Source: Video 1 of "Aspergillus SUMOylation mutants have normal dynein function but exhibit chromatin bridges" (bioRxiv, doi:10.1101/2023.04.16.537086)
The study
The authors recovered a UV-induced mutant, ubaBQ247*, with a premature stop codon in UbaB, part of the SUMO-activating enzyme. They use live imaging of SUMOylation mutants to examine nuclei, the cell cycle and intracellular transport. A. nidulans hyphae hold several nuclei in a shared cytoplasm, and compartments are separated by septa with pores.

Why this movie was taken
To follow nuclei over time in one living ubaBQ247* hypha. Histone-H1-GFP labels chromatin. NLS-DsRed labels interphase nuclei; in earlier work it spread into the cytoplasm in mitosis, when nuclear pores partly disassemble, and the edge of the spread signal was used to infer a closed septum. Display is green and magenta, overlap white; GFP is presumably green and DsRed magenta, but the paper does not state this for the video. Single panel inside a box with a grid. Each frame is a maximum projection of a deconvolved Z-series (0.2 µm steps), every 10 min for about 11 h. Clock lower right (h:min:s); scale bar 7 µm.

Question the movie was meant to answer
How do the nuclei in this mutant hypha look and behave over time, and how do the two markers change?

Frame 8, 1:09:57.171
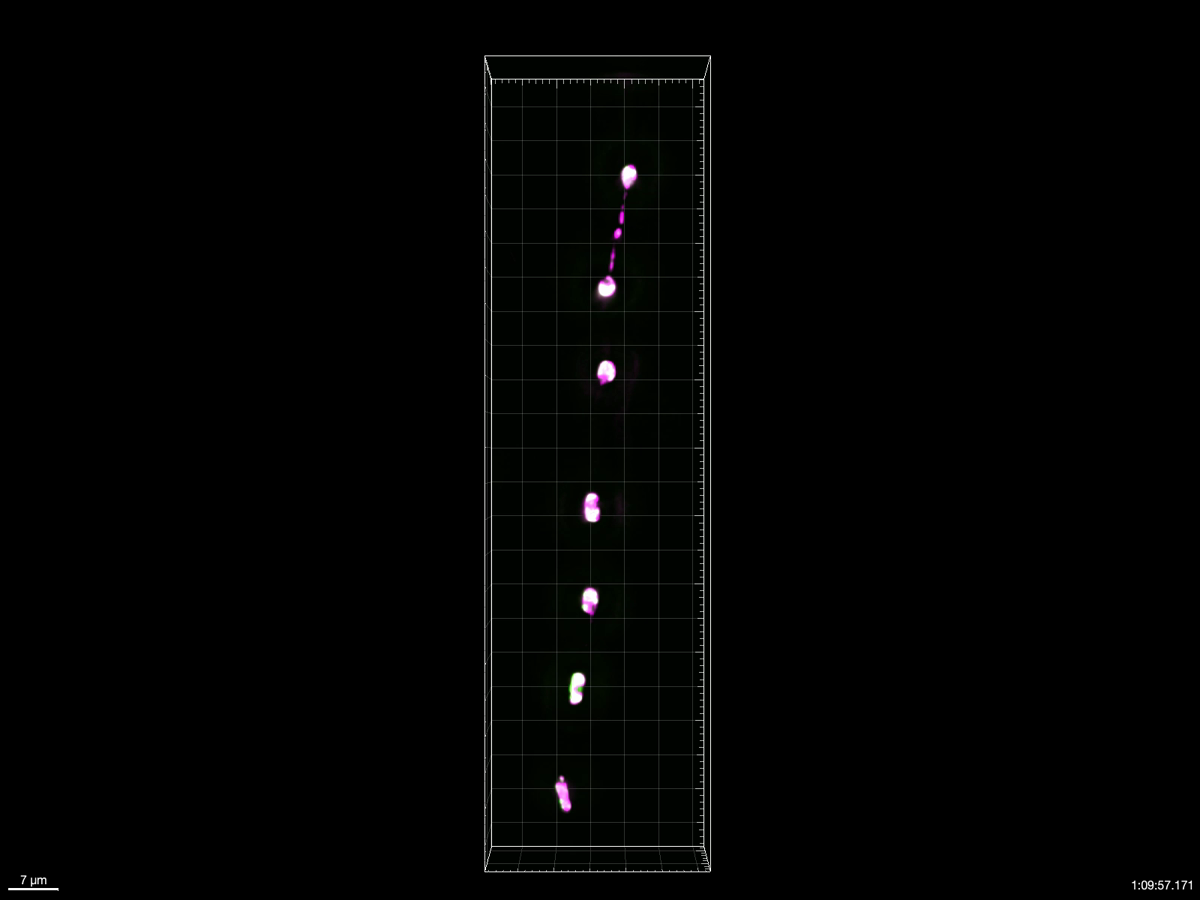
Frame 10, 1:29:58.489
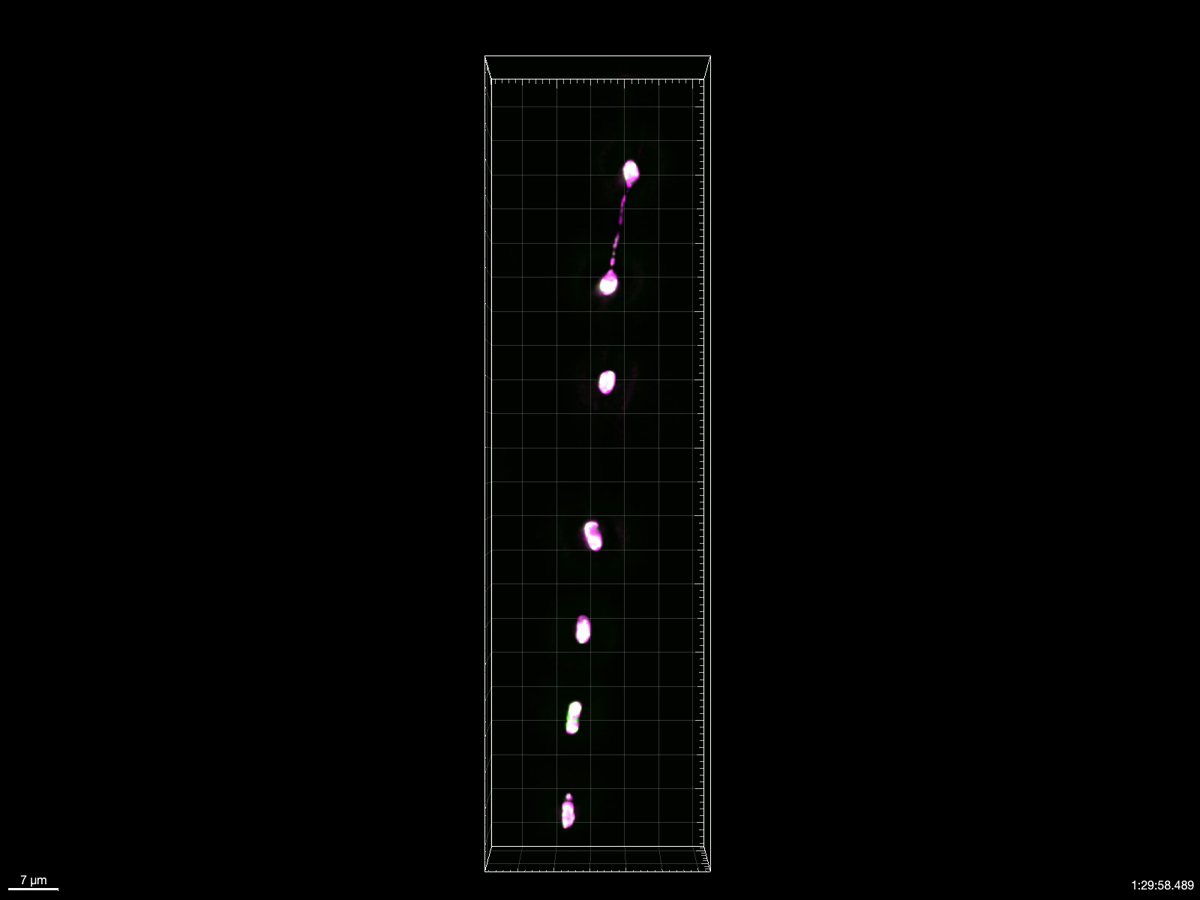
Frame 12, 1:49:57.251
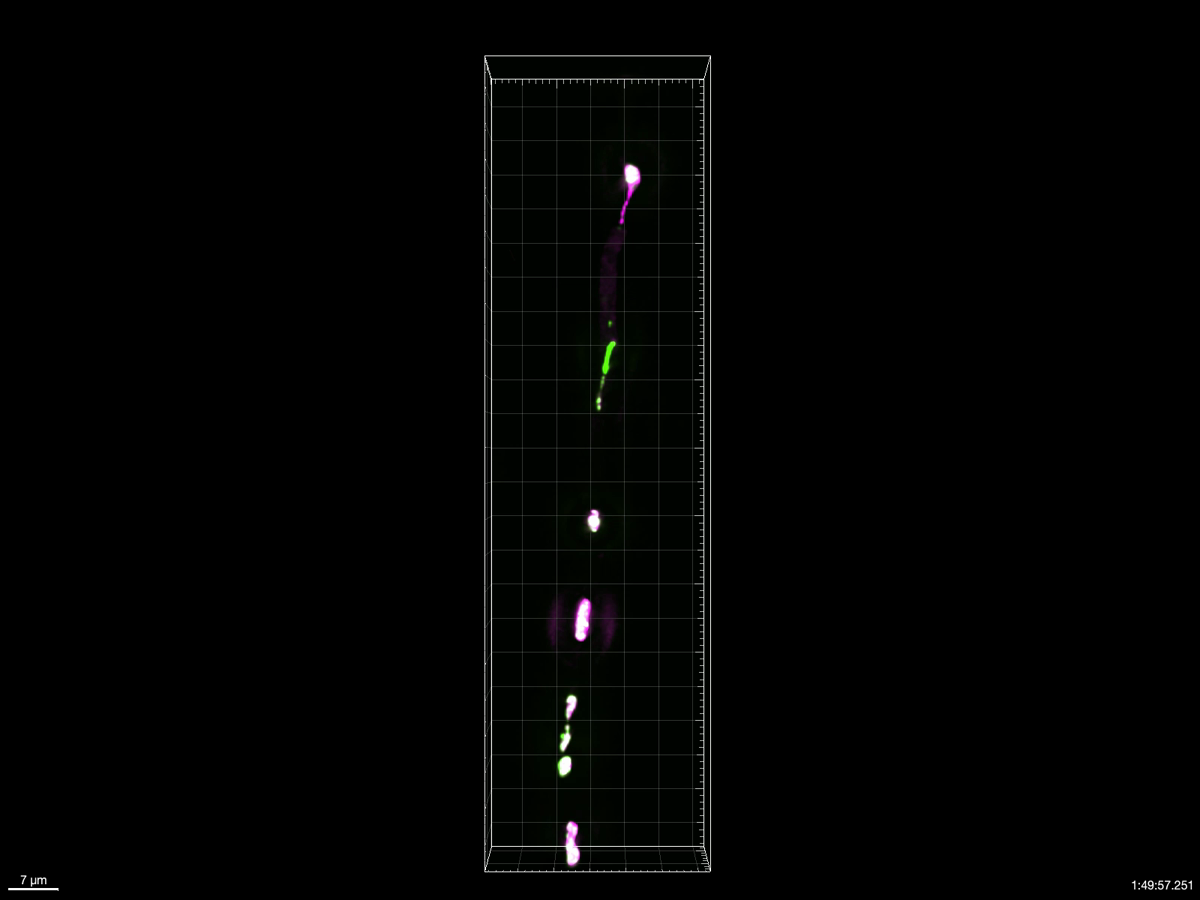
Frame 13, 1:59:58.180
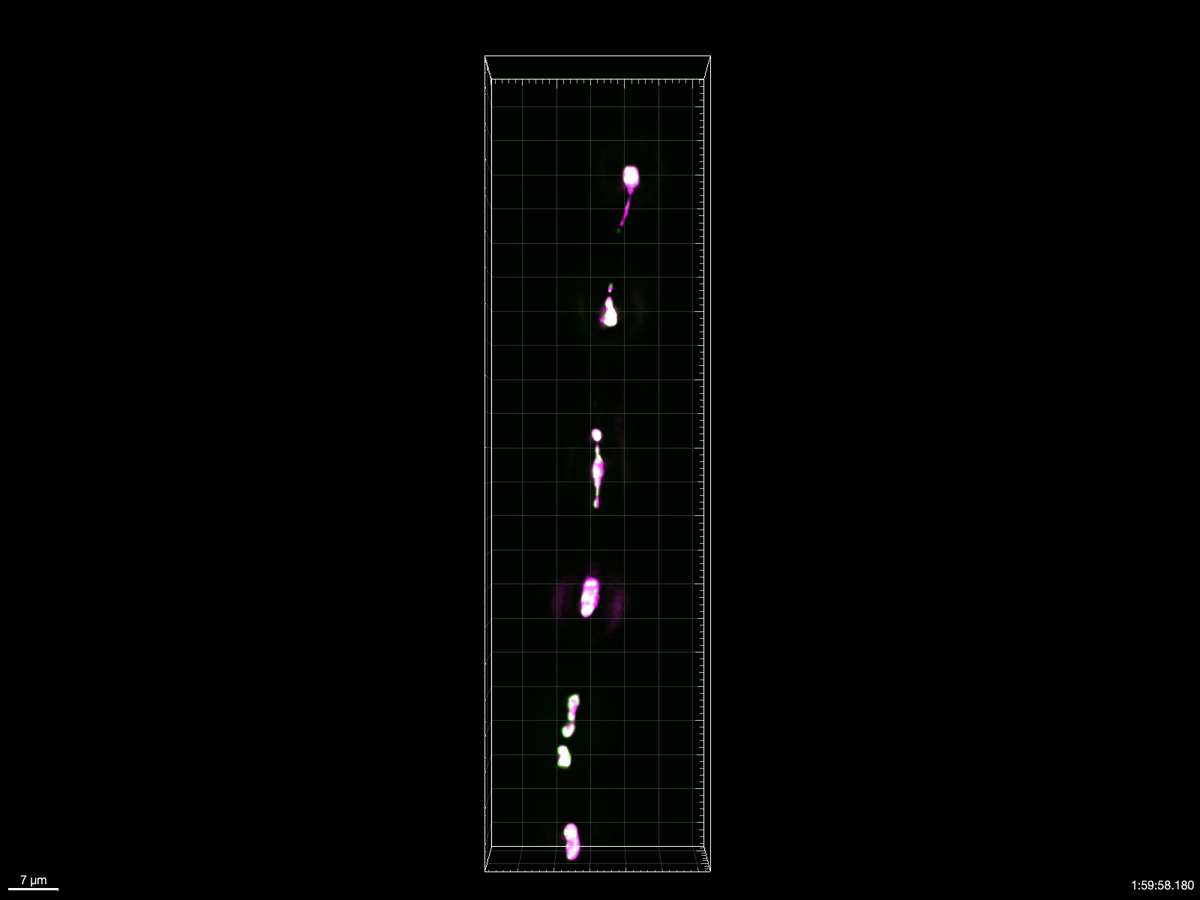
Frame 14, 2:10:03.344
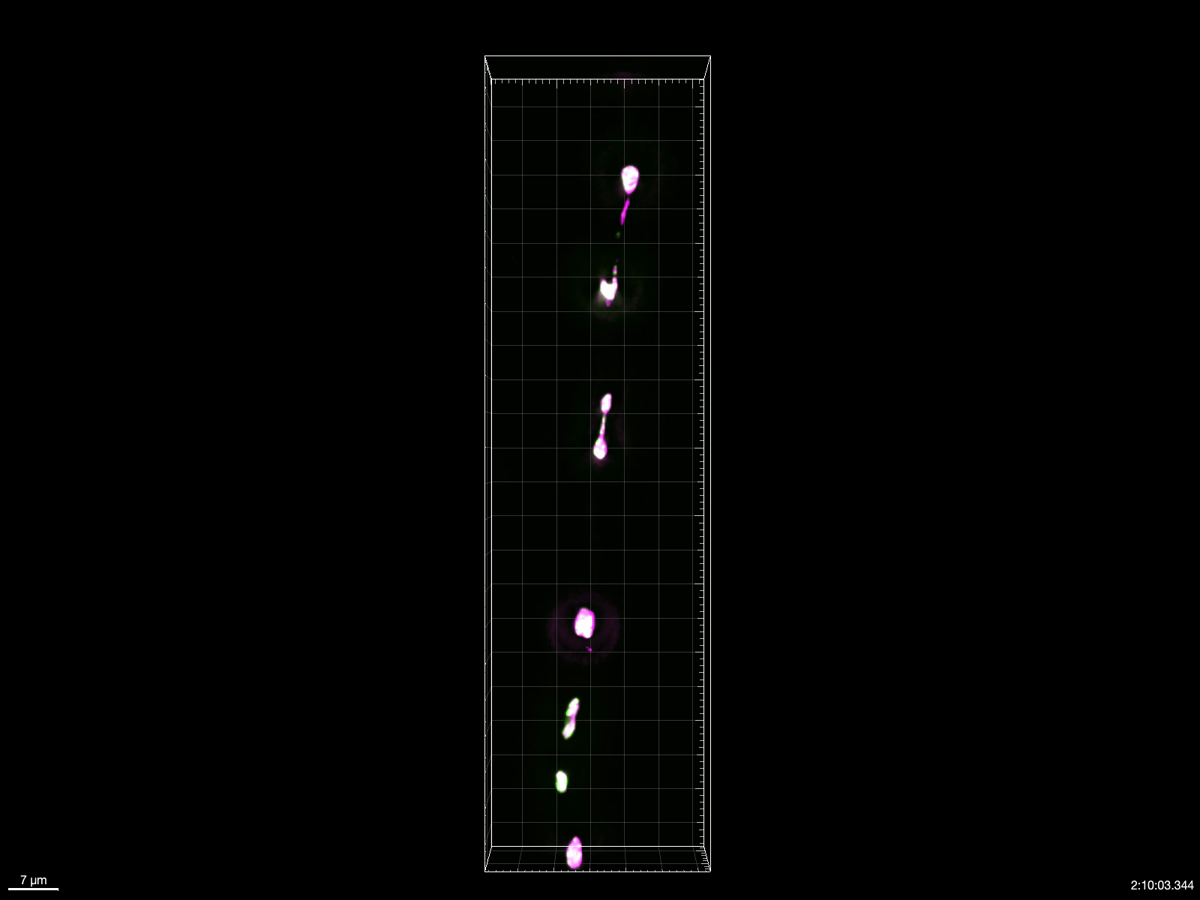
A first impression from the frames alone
A bridged pair splits into two cell-cycle states: the front partner enters mitosis while the rear partner stays in interphase. Seen: just before mitosis the two nuclei share a strand holding NLS-DsRed and H1-GFP. At 1:39:58 (notes) the front partner has released its DsRed and condensed, while the rear partner and its half of the strand keep theirs; by frame 12 the front half of the strand is gone and the rear stump is still filled. Known: A. nidulans septal pores close in mitosis, so neighbouring cytoplasms can differ in cell-cycle state. Inference: one possibly continuous envelope opened at one end without draining the other, so the bridge must have been sealed, plugged by chromatin or cut near the pore. This could be a way for a septum to insulate a nucleus that spans it.

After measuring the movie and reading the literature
A septum splits two bridged nuclei at mitosis
In one fungal hypha, two nuclei joined by a thin strand behaved oppositely at one mitosis, the front one dividing and the rear one resting; the paper already shows this, and the movie adds that the red protein in the strand was already interrupted at the future boundary up to 90 minutes before.

No septum, pore or envelope marker and no bleaching exist here, so the mechanism is untested; a drift check after frame 12 failed. Everything below is one strand in one hypha at one mitosis.

The observation is right. At 1:39:58 the second nucleus has condensed and lost NLS-DsRed, red protein fills the hypha in front of a square edge, and the rearmost nucleus with its half of the strand stays red. Ten minutes later the front half of the strand is gone and the rear stump remains. The rear nucleus is saturated, so only a large loss is excluded. The stump, which is not saturated, fell 8% in frame 11, then rose, with its septal half lower only in frame 12: no sustained draining, but slow leakage is possible.

The event is not new. It is Fig. 4 of the source paper, frame for frame. Wild-type compartments also split this way with no bridge (Fig. S2). At the second mitosis here, 2 of 2 unbridged nuclei behind the boundary kept DsRed, and 2 of 2 bridged pairs in front lost it in both halves. The simplest account is that the compartment, not the bridge, sets the state.

The first reader assumed a possibly continuous bridge that opened at one end without draining. The movie gives reason to doubt the open tube. In 10 of 10 frames before mitosis DsRed drops to background at the future edge; those rows are dark in 27 of 30 cases against 31% elsewhere on the strand (shuffles p=0.005), and the same measurement finds an unbroken strand there in frame 20. In 9 of 10 frames a bright bead sits just in front, steady to 0.18 µm while the nuclear ends move about 1.3-1.5 µm. Frame 10 speaks against: no bead there. Gaps also occur elsewhere, and gap and bead are not independent. I infer, without a marker, a septum present for up to 90 minutes with the strand pinched or broken in its pore. The paper allows an older septum but does not show it.

Whether the DNA was continuous cannot be told. H1-GFP is at floor along 70% of the whole strand, so its absence in the gap means little. A GFP dot stays near the septum in most of frames 12-18, red beads reach toward the front nucleus in frame 16, and the rear strand later extends over these rows, which fits poorly with a clean cut if the stage did not drift.

What is left as new is small: the gap and bead before mitosis, and the later strand behaviour. A septum and envelope marker, with one partner bleached before mitosis, would settle it.

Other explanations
(a) One conducting envelope, sealed only at mitotic entry: 20%. For: pores close at mitosis; bead absent in frame 10, just before. Against: DsRed gap in 10 of 10 earlier frames.
(b) Bridge already cut before mitosis: 35%, overlapping the best explanation. For: DsRed gap. Against: a line of beads spans the site. H1-GFP does not decide (at floor in 70% of the rest of the strand).
(c) Bridge cut by pore closure at mitosis, as the paper's wording suggests: 25%. For: front half vanishes. Against: it would lose DsRed anyway when its envelope opens; DsRed beads reach toward the front nucleus in frame 16 and the rear strand extends over these rows in frames 18-20, provided there was no drift, which could not be checked.
(d) Continuous bridge draining too slowly to see in 10-20 min: 20%. For: saturated nucleus, 8% stump drop in frame 11, lower septal half in frame 12. Against: no sustained fall in frames 12-14.
(e) Focus, splice or display artefact: under 3%. Fig. 4 has the same frames with separate channels.

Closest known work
Nearest: the source preprint 10.1101/2023.04.16.537086 (opened): same event, same frames. Left as new: only the DsRed gap (10 of 10 frames) and bead (9 of 10) at the future boundary before mitosis, and the later strand behaviour, in 1 strand.
PMC8999480 (opened, relevant passages): review saying NIMA leaves septal pores before mitosis and the pores close; no bridge. It cites Shen et al. 2014, the primary paper, which the searches did not return and which I have not read.
PMC4492595 (opened, relevant passages): nuclei within one A. nidulans cell differing in NLS-DsRed import after Src1 deletion; no septum or bridge across one.
PMC8699595 (opened, relevant passages): bridges and the abscission checkpoint, mainly in human and yeast cells; bridge envelopes may rupture in interphase; no septal pore.
PMC12528419 (abstract opening only): tension on bridged human nuclei.
Ten abstract searches found no other septum-crossing bridge with halves in opposite states; this is not exhaustive.

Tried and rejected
Halo around the saturated rear nucleus and first stump profiles: background subtraction removed the signal; stump redone in a check. Drift check: hyphal outlines exist only in frames 11-12 at usable contrast and the cross-match gave no usable answer, so drift after frame 12 stays unchecked. Counting separate gaps per strand: faulty, runs were merged, not used. Control on a bridge inside one compartment: 7 of 27 frames had any dark row and the dimmest row wandered (SD 17.5 px), in the expected direction, but the crop cut off the top of many pairs and the metric differs, so it is not counted as a control. H1-GFP gap as evidence for broken DNA: rejected, floor in 70% of the strand. Second boundary at threshold 50: too faint to detect; visible only with gain and as a binned mean.

